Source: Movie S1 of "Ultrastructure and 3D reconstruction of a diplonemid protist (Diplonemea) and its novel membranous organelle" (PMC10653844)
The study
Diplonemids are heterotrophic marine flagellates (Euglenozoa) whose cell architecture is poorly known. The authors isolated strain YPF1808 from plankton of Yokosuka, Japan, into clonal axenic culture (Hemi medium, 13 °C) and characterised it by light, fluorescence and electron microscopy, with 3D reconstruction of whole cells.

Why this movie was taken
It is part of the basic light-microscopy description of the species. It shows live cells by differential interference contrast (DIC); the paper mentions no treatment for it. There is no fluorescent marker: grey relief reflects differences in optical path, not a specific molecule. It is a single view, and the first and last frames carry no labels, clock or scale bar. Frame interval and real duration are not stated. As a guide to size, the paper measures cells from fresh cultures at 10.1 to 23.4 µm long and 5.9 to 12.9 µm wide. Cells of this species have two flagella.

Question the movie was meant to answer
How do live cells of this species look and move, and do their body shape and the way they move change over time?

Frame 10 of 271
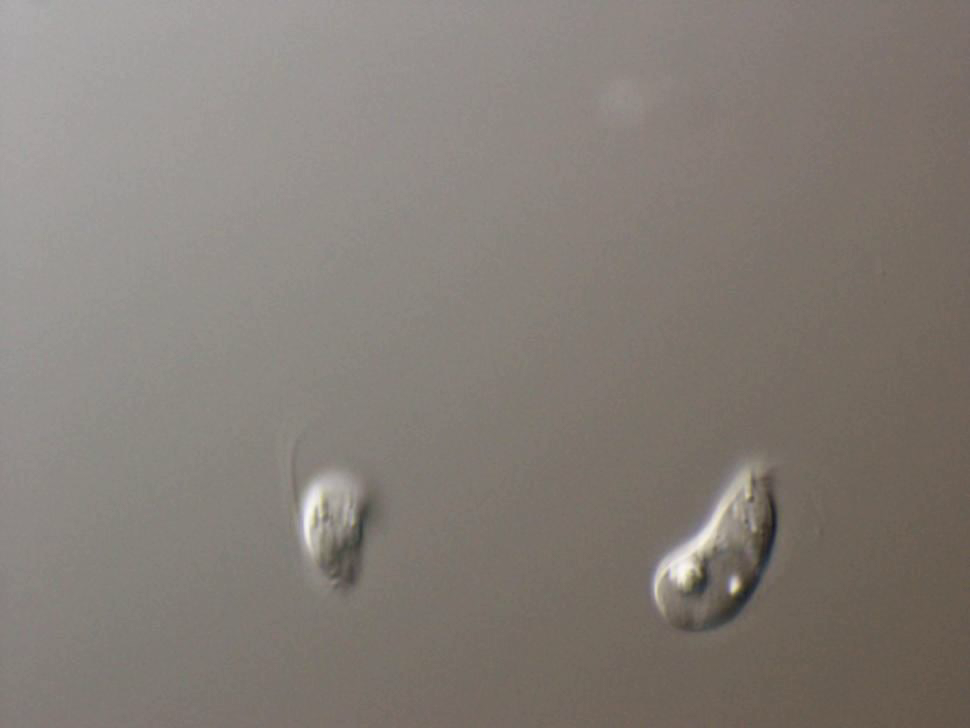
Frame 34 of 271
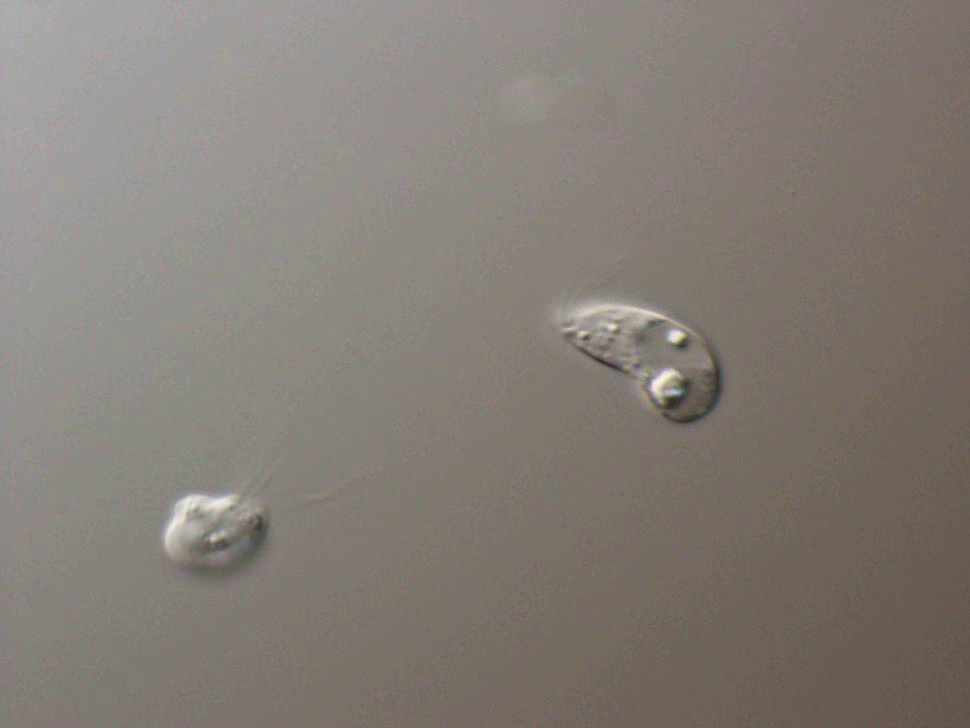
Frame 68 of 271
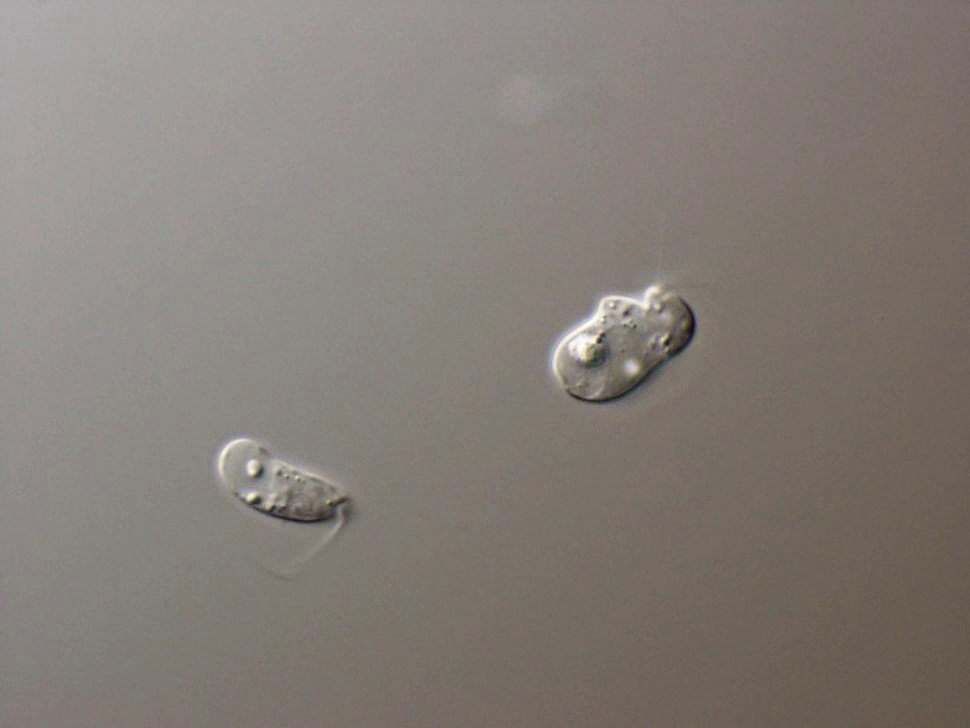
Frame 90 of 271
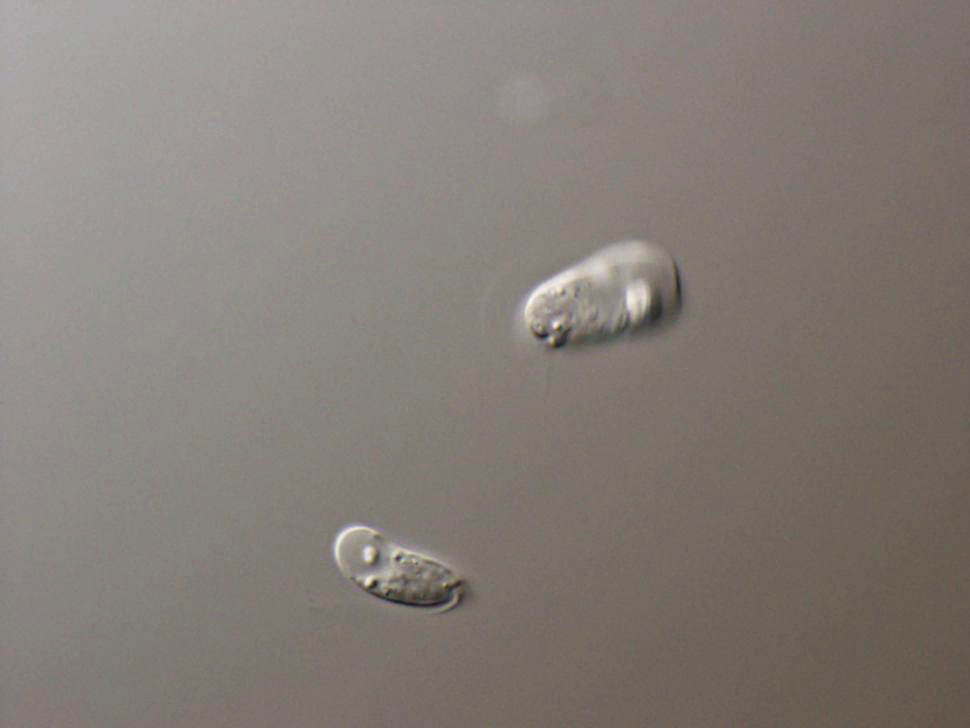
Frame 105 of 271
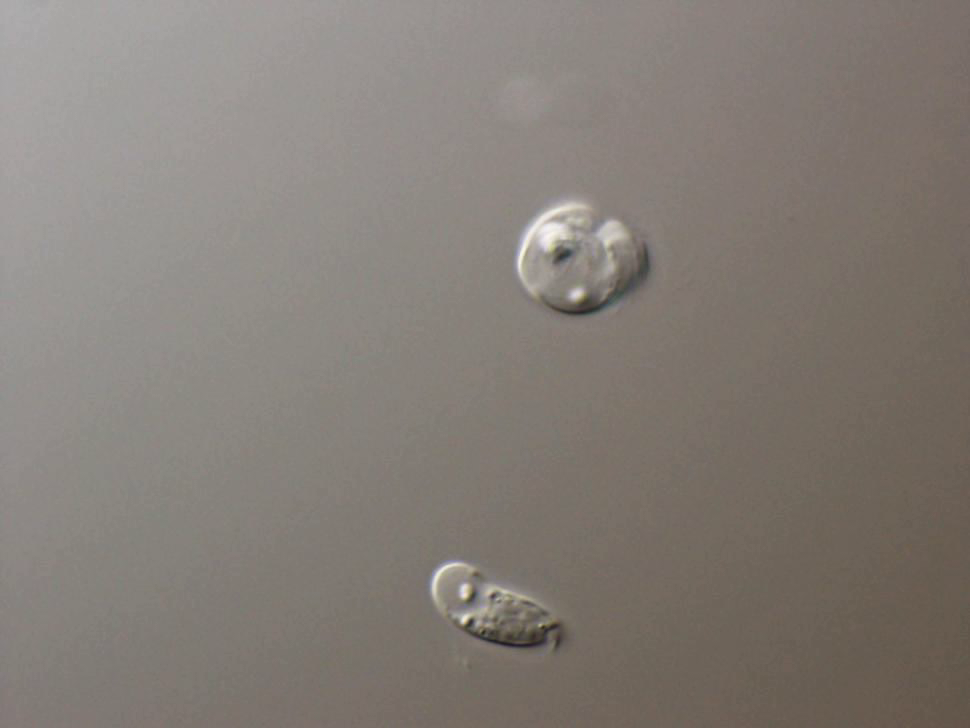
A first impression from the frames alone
The first cell turns in only one rotational sense and never shows its other face. The sampled headings of the first cell go counter-clockwise as viewed (up, left, down, right, up), adding up to roughly four full turns by my estimate, with no clear clockwise turn. The indented side and the large refractile body stay on the left of its heading, and the small refractile body and the visible flagellum on the right. It therefore never settles with its other face toward the viewer, even after folding, fast spins and loss of focus. The second cell, in its slow phase, also has the indented side on its left and the flagellum on its right, although it turns both ways. A fixed handedness suggests a chiral body or flagellar beat. Always showing one face suggests the cell is held against a surface by a particular side, a cue the notes lacked when they said no surface was visible. Near-wall circling with fixed handedness is known in other microswimmers; applying it here is inference.

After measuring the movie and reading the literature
One single-celled swimmer kept turning the same way
One marine flagellate (1 cell, 262 frames) turned about four full circles, almost always anticlockwise and with the same side toward the viewer, but the only other slow cell in the movie turned both ways, so no rule for the species is shown.

The large Lacrimia cell does turn one way, but this is one cell, and of the two slow cells in the movie only it does so. Followed from frame 10 to 271, its front end points up, left, down, right and up again. Registration gives 1485 degrees of net anticlockwise rotation, and the line joining its two refractile bodies gives 1562 degrees, slightly more than four turns. Clockwise steps total 70 degrees and the largest backtrack is 25 degrees. Slow leftward arcs alternate with rapid spins and a long near-rest.

The small refractile body lies to the right of the large one in all 262 frames, and no roll is visible. Weaker tests agree only mostly: mirror matching 41/51 and 43/51, outline bend 123 of 156. The first reader's statement that the visible flagellum is on the right fails: at about frames 62-68, 86-90 and 98-101 one projects to the left.

The second cell is the main evidence against a rule. In its slow phase it keeps one face (20/22 against its own template), and its outline is modestly of the same hand as cell 1 (51 left, 9 right, 16 flat). Yet it turns 107 degrees clockwise at frames 47-80, then about 50 degrees anticlockwise. Face does not by itself fix turning sense. The same result shows that the method detects clockwise turns and excludes a rotating fluid.

Cells swimming fast swing and change appearance, as the paper's 'oscillates around its longitudinal axis' says. Their outlines were mostly of the opposite hand (18/21 and 6/7) rather than evenly mixed.

My account, at about 50%, is that cell 1 is slow, not rolling and probably gliding, with a leftward bias from its asymmetric apex. Surface contact and flagellar force are untested, and fast spins pivot near the cell body, not the tip. A bias of this single cell (about 33%) or confinement (about 13%) are the rivals. The image may be mirrored.

The paper reports rotational movements and gliding; Figs 2, 3 and 5 and Text S1 plot no turning sense. Rotation about a surface-attached anterior is described in Diplonema japonicum, and the link between not rolling, exposed face and circling sense is established in sperm. What remains new is a careful measurement of one cell.

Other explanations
1. A bias or history of this one cell, with no general handedness (about 33%). For: one track, one of two slow cells, bouts from one cell not independent. Against: 1555 versus 70 deg is too one-sided for unbiased turning by this cell, though a personal bias fits.

2. Face held by confinement in a thin film, or by a large heavy body, rather than by adhesion of a particular side (about 13% alone; may contribute). For: it is the larger cell and chamber depth is not given in the Methods passage read. Against: smaller cells change face in the same field and cell 1 folds and spins freely.

3. Convection or stage motion (<2%): cells 1 and 2 turn oppositely at frames 47-80.

4. Aliasing or tracking error (<2%): most steps are under 10 deg, and the crops read the same by eye.

Display handedness could be mirrored by the camera; it was not stated.

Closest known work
Nearest in biology: PMC5845003 (Diplonema japonicum, opened). Gliding trophic cells 'may also be observed rotating around their anterior part by attaching to the surface via a single flagellum'; swimmers rotate about the long axis. Same: in-plane rotation of a slow diplonemid versus rolling swimmers. Differs: genus; no turning sense in the passages read; fast spins here pivot near the body.

Nearest in principle: PMC4354980 (mouse sperm, opened). Non-rolling cells circle in a sense set by which face is up, without exception in more than 50 cells. Differs: here only one cell, and cell 2 breaks a strict rule.

PMC8387022 (bovine sperm, opened): non-rolling cells circle through asymmetric beating; rolling cells progress.

PMC10653844 (source, opened): rotational movements and gliding.

PMC12423646 (flagella review, opened): passages returned do not address this.

Left as new: only the measured one-way turning and constant face of one Lacrimia cell.

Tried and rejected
Corrected from my first version: the 20/22 texture result for cell 2 compares cell 2 with itself, so it shows a constant face, not the same handedness as cell 1. The cross-cell comparison is now the outline test: cell 2 in its slow phase has the indented side left in 51, right in 9 and flat in 16 of 76 frames (median bend only 0.019, half that of cell 1), so agreement in handedness is modest. At frames 17-31 it is undecided (1 left, 2 right, 5 flat).

The fast-cell comparison did not come out as evenly mixed: cell 2 fast 18 of 21 and cell 3 6 of 7 frames indented on the right. They therefore oscillate rather than roll evenly, and can show the opposite outline; only elongated frames count, and the measure makes errors. The mirror test in fast cell 2 was 10/16.

Two early trackers locked on the cell edge and their +737 deg is discarded; the first cell 2 track failed. Simple tethering by the front tip is rejected for the fast spins. Bulk flow is rejected. Nine literature searches (titles and abstracts only) found no report of turning handedness in diplonemids.

